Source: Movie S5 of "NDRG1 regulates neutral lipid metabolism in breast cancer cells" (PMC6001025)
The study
The authors silence or overexpress NDRG1, a stress-induced protein with no known enzymatic activity, in human breast cancer cell lines and test effects on cell growth, survival, shape and lipid handling.

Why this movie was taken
It is one of six live recordings of SKBR3 cells, three of control cells (Movies S1-S3, shRNA against GFP) and three of NDRG1 knockdown cells (Movies S4-S6). This one shows knockdown cells carrying a lentiviral shRNA against NDRG1; which shRNA is not stated. Single panel, phase contrast, no fluorescent marker. Cells were plated in 6-well plates, left to attach for 24 h, refed, then filmed in a warmed, humidified 5% CO2 chamber with autofocus on. The methods give one image every 10 min for 48 h, but the file has 413 frames, more than that would produce, so the exact timing of this file is unsure. No clock or scale bar is visible.

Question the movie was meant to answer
How do SKBR3 cells with reduced NDRG1 behave over time, in division, survival and shape, compared with control cells?

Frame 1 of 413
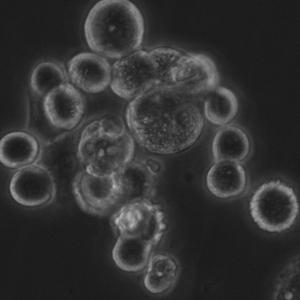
These are SKBR3 cells, a HER2-amplified human breast cancer line that normally attaches, spreads loosely in clusters, rounds up to divide and spreads again. Adhesion, the actin cortex, the cell cycle and membrane and lipid supply all shape that routine. Here an shRNA has lowered NDRG1, a stress-induced protein without known enzymatic activity, and the film asks whether the cells still divide, survive and hold their form.

At the start the cells sit in a loose, uneven cluster, and most are round with bright rims, so they are thick and poorly spread despite at least a day to attach. Rounding alone does not mean mitosis: no chromosome plate is evident, and SKBR3 is often weakly adherent. Touching pairs could be recent daughters or just neighbours. A thin, flat margin among the left-hand cells suggests that some spreading is possible.

Size varies widely. The largest central cell is several times the area of its small neighbours and packed with granules, perhaps lipid droplets or other vesicles, which phase contrast cannot distinguish; failed division is one possible origin. Another cell holds large vacuole-like compartments. Lower down, a bright, granular body lies against a cell with a knobbly, blebbed rim. Both looks can mean stress or death, but also loose attachment and a weak cortex, so neither fate is settled. Without the control movies, none of this can yet be assigned to NDRG1 loss.

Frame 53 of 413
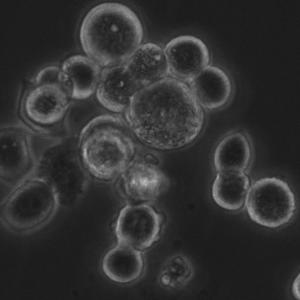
The cells are sorting into different fates: some gain adhesion, at least one dies, and none clearly divides. The two left-hand cells, round at the start, flatten and extend thin margins, the upper one first, so knockdown cells can still build matrix contacts and push out actin-driven edges, though most stay round.

The smallest lower cell loses its smooth outline abruptly, between frames 20 and 24, as a pale bubble of membrane swells beside it, and it stays a shrunken, granular remnant. That fits membrane failure in a dying cell, though phase contrast cannot identify the pathway. The bright, granular body rolls off its blebbing neighbour and stays compact without fragmenting, so it may be a loosely attached round cell; its death is not shown. The blebbing cell persists while its blebs swell and retract, so they did not mean imminent death.

Beside the giant cell, a round cell slides up over the vacuolated one until it seems nested in a crescent. This resembles cell-in-cell engulfment such as entosis, but their outlines cross on the way, so overlap is more likely. The giant cell stays intact, so its size and granules are compatible with survival so far.

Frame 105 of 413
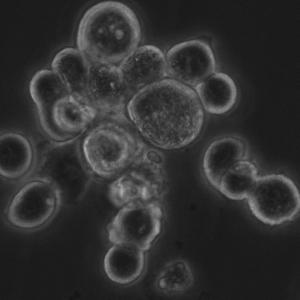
Contacts between neighbours now dominate: cells wrap around one another while two others lose their hold on the dish. In the right-hand chain, the upper cell changes from a teardrop to a crescent cupping its smaller neighbour, and at the cluster's left edge another crescent thickens around a round cell that shrinks and turns irregular. With the earlier nested pair still in place, three sites resemble cell-in-cell formation. In epithelial cancers, entosis begins with detachment and cadherin contacts and is driven by actomyosin in the invading cell (PMC12524069). That would fit here, but one cell lying over another could look the same.

The two spread left-hand cells pull back and round up again, so their spreading was reversible. The bright granular body switches repeatedly between a single bright mass and several lobes without lasting fragmentation, which fits a loose cell tumbling or blebbing at least as well as death. The cell below it goes nearly smooth, then blebs strongly again; its smoother rim was only a lull. The large uppermost cell gains bright inclusions, possibly vacuoles or lipid droplets. No division is visible, and the giant cell survives.

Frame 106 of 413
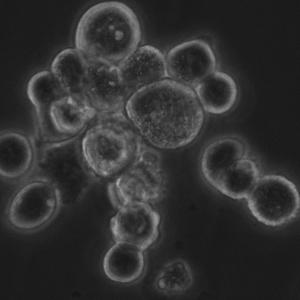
The bright body below the nested pair shifts over its neighbour, with no sign that it has ruptured. In one frame its bright lobes give way to a flatter, paler granular disc with a thin fold along one side. A body this loose has already switched between bright and pale several times, and turning over, or sliding across the flat, fuzzy-edged cell that lies beneath it, would change its refractility in this way. Membrane rupture would also lower refractility, but a single pale frame does not show it.

The blebbing cell beneath keeps its boundary, but its blebs shrink and its outline rounds up. Blebs generally swell where membrane leaves the cortex and retract as actin and myosin rebuild beneath it, so this cell is probably still contractile.

At the cluster's left edge, the crescent cell flattens: its thick curved rim becomes a thin margin, drawn taut to a corner, while the cell in its hollow becomes more angular. The wrapper probably still holds the dish there. In the right-hand chain, the border between crescent and small neighbour fades, which suggests closer wrapping or overlap but does not prove engulfment.

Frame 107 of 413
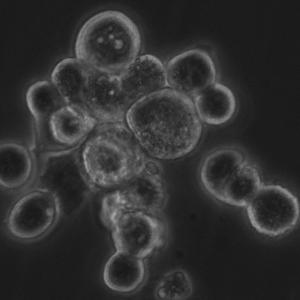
The bright body below the nested pair separates visibly from the cell beneath it. Bright, lumpy material now lies to the left, and to the right a dark, rounded cell with a fuzzy edge is exposed, with a small vesicle still at its upper margin. So quick a swing, and the return of dense, refractile material, show that the paleness one frame ago came from overlap or tumbling. Whether the bright body is a loose living cell or a dying one stays open, since it neither shrinks nor breaks up.

The blebbing cell beneath loses its distinct left bulge while a broader, hazy protrusion lies along its right side. Blebs that come and go at different places suggest a cortex that still detaches and repairs locally.

In the right-hand chain, the small neighbour's free edge turns bumpy, perhaps from blebbing of its own, and its border with the crescent cell is visible again. The earlier fading was therefore not progress toward engulfment. The left-hand wrapper keeps its taut margin around a rounder inner cell, and the giant cell remains intact.

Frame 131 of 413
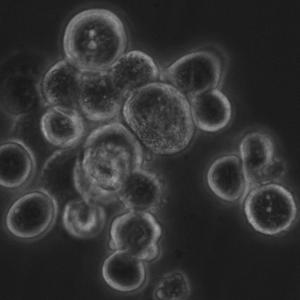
Wrapping proves reversible at two of the three possible cell-in-cell sites, and the third now looks more like overlap. In the right-hand chain, the crescent cell and its neighbour separate into two distinct cells. The neighbour stays smooth until, late in the interval, it narrows beside a hazy, lumpy lobe, perhaps a large bleb. At the left edge, the wrapper abruptly loses its bright round body and taut margin; it has probably flattened into the broad, dim patch there, though lifting out of focus is possible. Its former inner cell remains whole.

In the central pair, the upper cell forms a thicker cap, but a second outline runs outside its lower-left edge. The coarse inner zone is therefore probably where two bodies cross, although an enclosed cell is not excluded.

The bright body slides clear of the dark, fuzzy-edged cell, which stays flat on the dish, and becomes a separate round body that has not broken up. A loosely attached cell would look like this. The upper-right cell extends a thin outer margin, so adhesion still varies cell by cell. No completed division is visible.

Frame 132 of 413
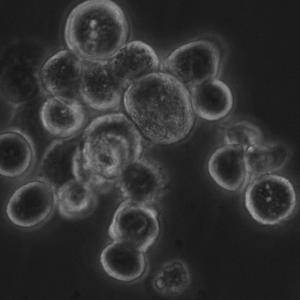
The small cell in the right-hand chain probably cleaves, with violent blebbing, in a single frame step. Where it sat narrowed beside a hazy lobe, two pale, uneven lobes of similar size now splay from a bright point against the left-hand cell. The narrowing, the equal lobes and their shared point fit a furrow, while the pale sprawl suggests very large blebs. In blebbing generally, pressure drives membrane outward and it retracts once a cortex reforms inside (PMC4632591). No chromosome plate is resolved, so early death by fragmentation remains possible. The neighbours keep smooth rims, so the change is local to that cell.

The blebbing cell below the central group does the opposite: its side blebs retract and its edge tightens, another sign that its cortex still contracts and repairs. In the central pair the cap persists while borders within it rearrange into a curved band, as a shifting overlap would; an enclosed, changing body is not excluded. The upward movement shared by all cells is a field shift, not migration.

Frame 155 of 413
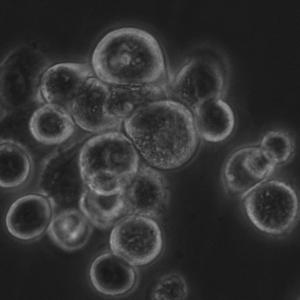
The central pair now reads clearly as two overlapping cells. The apparent inner body slides down to the upper cell's lower edge and narrows to a lens, while a cup-shaped cell emerges below. That lens is probably where the two bodies overlap, although an enclosed cell escaping remains possible.

In the right-hand chain, the splayed lobes quickly contract into two compact bodies of similar size, one lying over the left-hand cell and the other becoming round beside it. This recovery makes an irregular, blebbing division more likely than early death, but the cell could also have fragmented; no chromosome plate was seen.

The blebbing cell near the bottom throws out one large lobe, promptly resorbs it and rounds up smoothly, so its cortex still repairs itself. The bright body beside it holds its round outline. The cell between the uppermost and giant cells loses its bright rim and flattens into a thin sheet, probably renewing its grip on the dish.

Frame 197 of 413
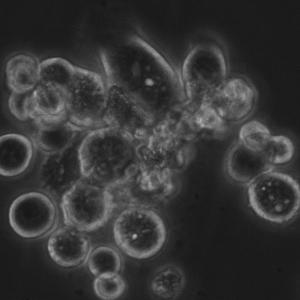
Knockdown cells can divide: the smooth round cell below the former blebber shows a chromosome plate, pinches into a dumbbell of equal lobes at frame 176, then becomes two small daughters that part, bleb and draw together again. NDRG1 loss has not blocked metaphase or cytokinesis. The flat upper-left cell rounds up, elongates and splits soon after; its lower product later turns ragged, and a ring-shaped and a dim, flat body replace it, so the lineage there is unclear.

The giant cell rounds, then elongates and narrows into two lobes that separate before both turn into ragged, refractile lumps. A furrow ahead of the blebbing favours violent cytokinesis over membrane failure, though the outcome is open. The small smooth cell beside it looks coarse only where lumps spread across it.

The bright round body at lower left throws out lobes, takes them back, flattens into a polygon and rounds up as a granular cell, so it was alive. The uppermost cell elongates and spreads. Several cells accumulate bright inclusions, possibly lipid droplets, which need a specific stain. The central pair separates into distinct cells, confirming overlap.

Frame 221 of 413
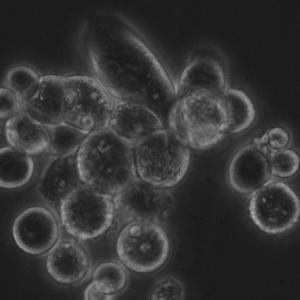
The giant cell completes a violently blebbing division. Within four frames its ragged lumps gather into two rounded cells: a granular one that settles against the central cell, and a larger, coarse body toward the upper right. Both persist, so their cortex has evidently recontracted after cytokinesis. The smooth-rimmed cell behind the coarse daughter is the neighbour that stood there before, cleared of the lumps that hid it, not a third daughter. At the cluster's upper left, ring-shaped bodies settle into small, smooth round cells, which supports recent division there too.

One of the two compact bodies in the right-hand chain fails. By frame 204 it has abruptly broken into a cluster of small vesicles, and it does not recover, which fits apoptosis, while its partner stays round. If they were sisters, that division yielded only one lasting daughter. The clearly cleaved lower pair remains intact.

The uppermost cell stretches further along the dish, while the flat cell beneath it rounds up. Ring-like vesicles enlarge in an upper-left cell and a lower round cell, favouring vacuoles there over lipid droplets.

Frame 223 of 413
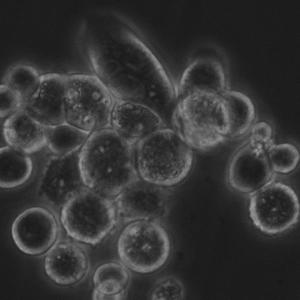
The dying cell in the right-hand chain is now handled as debris: its fragments gather instead of dispersing. The small vesicles pull together into a tight clump on the upper edge of the left-hand cell, and the largest remnant swings over with them, shrinking slightly. They are probably tethered by sticky membrane. In other epithelia neighbours can engulf such fragments, but here I see only contact. The surviving partner stays smooth and round.

The giant cell's two presumed daughters persist, and the granular one regains a more complete, rounder rim, which supports recovery after division. Below the central cell, a round cell turns polygonal with taut corners, suggesting new anchorage to its neighbours or the dish. The large ring-like vesicle in the lower round cell fades over two frames; it may have emptied, fused or moved out of focus, so vacuole loss is not established. The clearly cleaved sisters overlap in a changing arrangement, both apparently intact.

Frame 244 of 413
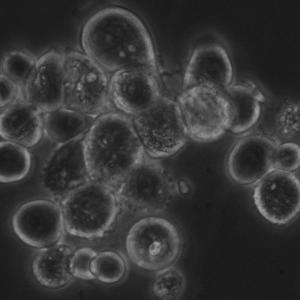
Adhesion is being redistributed: the uppermost cell lets go of the dish while cells deeper in the cluster tighten their contacts. Its long body steadily shortens into a bright-rimmed pear that tapers toward the cluster, probably because actomyosin contraction now outpulls its outer matrix contacts. This may be retraction or early mitotic rounding; no chromosome plate is visible. The cell beneath it also rounds up, whereas the giant cell's granular presumed daughter loses its round outline and fits its neighbours with straight borders, suggesting firmer cell-cell adhesion.

The dying cell's fragments come off the left-hand cell together and drift away, so my suggestion of sticky tethering holds at best between fragments, and engulfment did not follow.

The clearly cleaved sisters briefly overlap almost completely, then lie side by side, both intact. The lower round cell gains a bright, lobed inclusion, so its vesicles are still remodelling, although debris lying on top could look similar. No new division is visible.

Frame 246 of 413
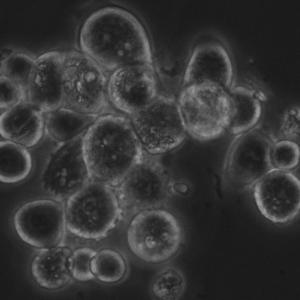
The left-hand cell of the right-hand chain has switched from rounded to spreading, so a knockdown cell can still build new dish adhesions quickly, well past the middle of the film. Its bright rim first doubles on the free side, then fades as a thin skirt fans out over bare dish, away from its neighbours. Actin polymerisation at that edge is probably pushing out a lamella while new matrix contacts hold it down. The dark curved streak just beyond was absent one frame earlier and lies clear of the skirt, so it is more likely drifting debris than a leading edge. As this cell flattens, its border with the small round neighbour sharpens, so their earlier blurred contact was probably overlap. The neighbours stay round: the switch is that cell's own.

The lower round cell shifts toward the cluster, probably because it is loosely attached. Its lobed inclusion separates into a ring-like body and a smaller spot, both still within the cell outline, which favours vesicle remodelling, though rolling could rearrange them too. The uppermost cell keeps its pear shape, without further progress toward division.

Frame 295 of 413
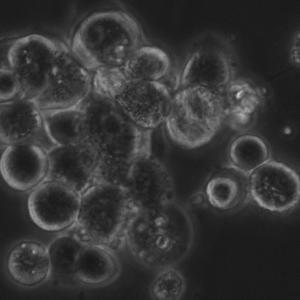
Mitosis drives this interval. The left-hand cell of the right-hand chain abandons its lamella and becomes a smooth sphere, so its spreading was brief. It shows a chromosome plate at frames 265 and 266, elongates with two separated chromosome bands at 268, and is two bodies one frame later. Both daughters sprawl into ragged lobes, then recontract by 273: violent blebbing here follows normal-looking chromosome separation. Beside the small round neighbour, one daughter stays round and the other flattens, probably as the thin skirt beneath a compact body.

The cell beneath the uppermost one also turns ragged, then two bodies occupy its place, a smoother one and a lumpy one: probably an irregular division. The smooth neighbour of the giant cell's coarse daughter rounds fully, shows a faint plate-like line, stretches and splits into lobes, and is now refractile lumps; blebbing division is likely, its outcome still open.

Elsewhere, adhesion wins. The central cell and the vesicle-filled lower cell flatten widely, and one cleaved sister dims as it spreads, so the daughters still survive and reattach.

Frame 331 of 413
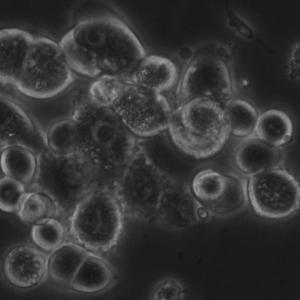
Division now outweighs death in this knockdown cluster. The refractile lumps beside the giant cell's coarse daughter resolve within six frames into two rounded cells, one smooth from the start and the other slower to smooth its edge. Both persist, so this was a blebbing division, not death. Two smooth round cells at the cluster's left edge then divide in turn: the upper splits into two, and soon the lower passes through a ragged stage into two smaller bodies. Close entry into mitosis suggests these cells still cycle and cleave, with violent blebbing often recoverable.

In the right-hand chain, the compact body moves from the middle of its "skirt" to one side, so the skirt is a separate, flatter cell beneath it, probably the recent daughter under its small neighbour.

Adhesion also continues. The cleaved sisters press together along a straight border, and the uppermost cell broadens again. The vesicle-filled cell abruptly loses its wide outline and becomes a thin, granular patch that keeps a ring-like vesicle for some frames and then persists, so retraction with flattening is more likely than collapse.

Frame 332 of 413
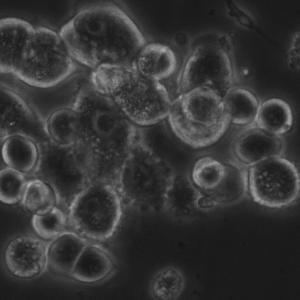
The cluster mostly holds steady over this single step: the recently divided cells stay intact and no new division or death begins, which supports reading the recent ragged stages as recoverable mitoses. At the left edge, the coarser of the newest small bodies rearranges its inner contrast but keeps its outline, so it may still be settling after division.

The clearest change is local to the right-hand chain. The small ring-like vesicle at the flat cell's lower edge becomes a longer, granular flap lying against that edge. This vesicle has already drifted around the pair and changed shape between frames, so it is more likely loose debris tumbling than a bleb filling with cytoplasm. The flat cell and the round cell lying over it are otherwise unchanged.

In the giant cell's coarse daughter, the rounded inner contour now shows a lower border as well. Earlier nested pairs came apart, so an overlapping cell is more likely than engulfment, and a slight focus change could have revealed this edge. The common upward movement is a field shift, not migration.

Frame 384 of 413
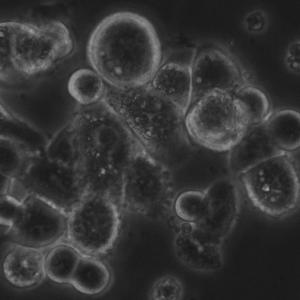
One division appears to undo itself: at the left edge, the two newest small bodies join at frame 337 into one pear-shaped outline, then a single smooth oval about one and a half times as wide as either. Daughters still linked by a bridge can regress into one, probably binucleate, cell, although overlap is not fully excluded because a small body remains beside it. The oval later spreads into a polygon, so it is alive.

Elsewhere, spreading dominates. The lumpy body below the uppermost cell becomes a smooth, bright-rimmed sphere, evidence of cortical repair. The granular cell beside it flattens and gains a long straight border with the cell below, and its smooth upper neighbour becomes angular, so matrix and cell-cell adhesion probably rise together. The thin granular patch creeps out onto bare dish below the right-hand chain's flat cell, so it survived.

The uppermost cell retracts its taper and rounds into a sphere, which it holds without cleaving: mitotic entry, possibly delayed, or simple detachment. Late in the interval the upper-left cell elongates into two lobes and turns ragged, so blebbing division is likely. The cleaved sisters round up again, still joined.

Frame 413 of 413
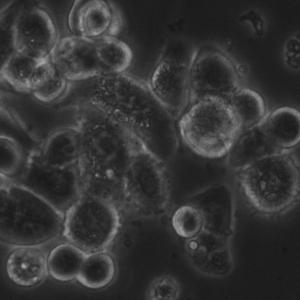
The long-rounded uppermost cell divides multipolarly, so its sphere was a slow mitosis, not simple detachment. It turns three-cornered at frame 394 and by 395 is cleft into at least three rounded lobes, with a further ring overlying them. The lobes then dissolve into violent blebs and gather within about ten frames into at least three bodies: two joined beside the granular cell and one above. More than two products fit a very large, possibly polyploid cell, but no chromosomes are visible and the fate of each product is unknown. The ring around the top body may be overlap, as in earlier nested pairs.

The ragged upper-left cell quickly resolves into two rounded bodies that persist, favouring division over death. The small round cell moves against the lower one and overlaps it. Meanwhile the granular cell and its upper neighbour extend along the space the sphere left, probably by building new adhesions.

The cleaved sisters remain intact. The film ends with knockdown cells still dividing and spreading. Control cells in Movies S1 and S3 also bleb violently as they cleave, so blebbing alone cannot be credited to NDRG1 loss.

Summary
SKBR3 cells alternate between gripping the dish, where actin pushes out thin margins and matrix contacts hold them, and rounding, where cortical contraction outpulls those contacts for mitosis or simple detachment. The film has no clock, so times are frames. At frame 1 this knockdown cluster is mostly round and poorly spread. Through frame 155, cells spread and retract, overlap reversibly and bleb; one small cell collapses for good at about frame 24, and one probably divides with heavy blebbing from 131. At 176 a round cell with a chromosome plate cleaves into two. From 177 to the end, roughly nine more cells round up and split, usually through ragged lobes that recontract; one split apparently reverses at 337. One compact cell in the right-hand chain fragments by 204. Spreading in the cluster's centre grows after about frame 244, and by 413 many central cells are flat and granular, with straight borders, while others stay round.

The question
The movie answers partly. Knockdown cells divide: a plate and cleavage are clear at 173–177, and plate, chromosome separation and cleavage at 265–273. Most survive; clear deaths are few (about 24 and 204). Shape is changeable and mostly round, with spreading later. Control cells in Movies S1–S3 are mostly flat with visible nuclei, whereas the knockdown cells here and in Movies S4 and S6 are mostly round, which fits weaker spreading after NDRG1 loss. The imaging contrast also differs, each film is one chosen field, and knockdown is unchecked in these cells, so this is suggestive only. Division and death rates were not compared.

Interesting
First, violent blebbing at cleavage follows normal-looking chromosome separation and usually recovers (265–273, 295–301). Control cells do it too (Movie S1, 301–305; Movie S3, 210–214), so it is probably a habit of this line, perhaps from high pressure or weak membrane-cortex attachment. I am confident of the sequence, less of the cause. Bleb size and recovery time scored blind in all six movies, with labelled membrane and phospho-ezrin staining, would test an added NDRG1 effect.

Second, very large cells divide. The giant cell splits in two (193–198), and the uppermost cleaves into at least three lobes (394–395). This fits multipolar mitosis of a polyploid cell shedding excess genome. Confidence is good for the cleavage, low for the genome. Centrosome and histone imaging, then DNA content of the products, would decide.

Third, two small bodies from a recent division seem to rejoin into one cell (336–338), while the cleanly cleaved sisters part, return and stay in contact for over 200 frames (176–413). An unsevered bridge could explain both, and failed cytokinesis could be how giant cells arise. Confidence is moderate for the rejoining, low for the bridge, since control pairs also stay together. Midbody and nuclear labels, and photobleaching of a cytoplasmic dye in one sister, would distinguish these.

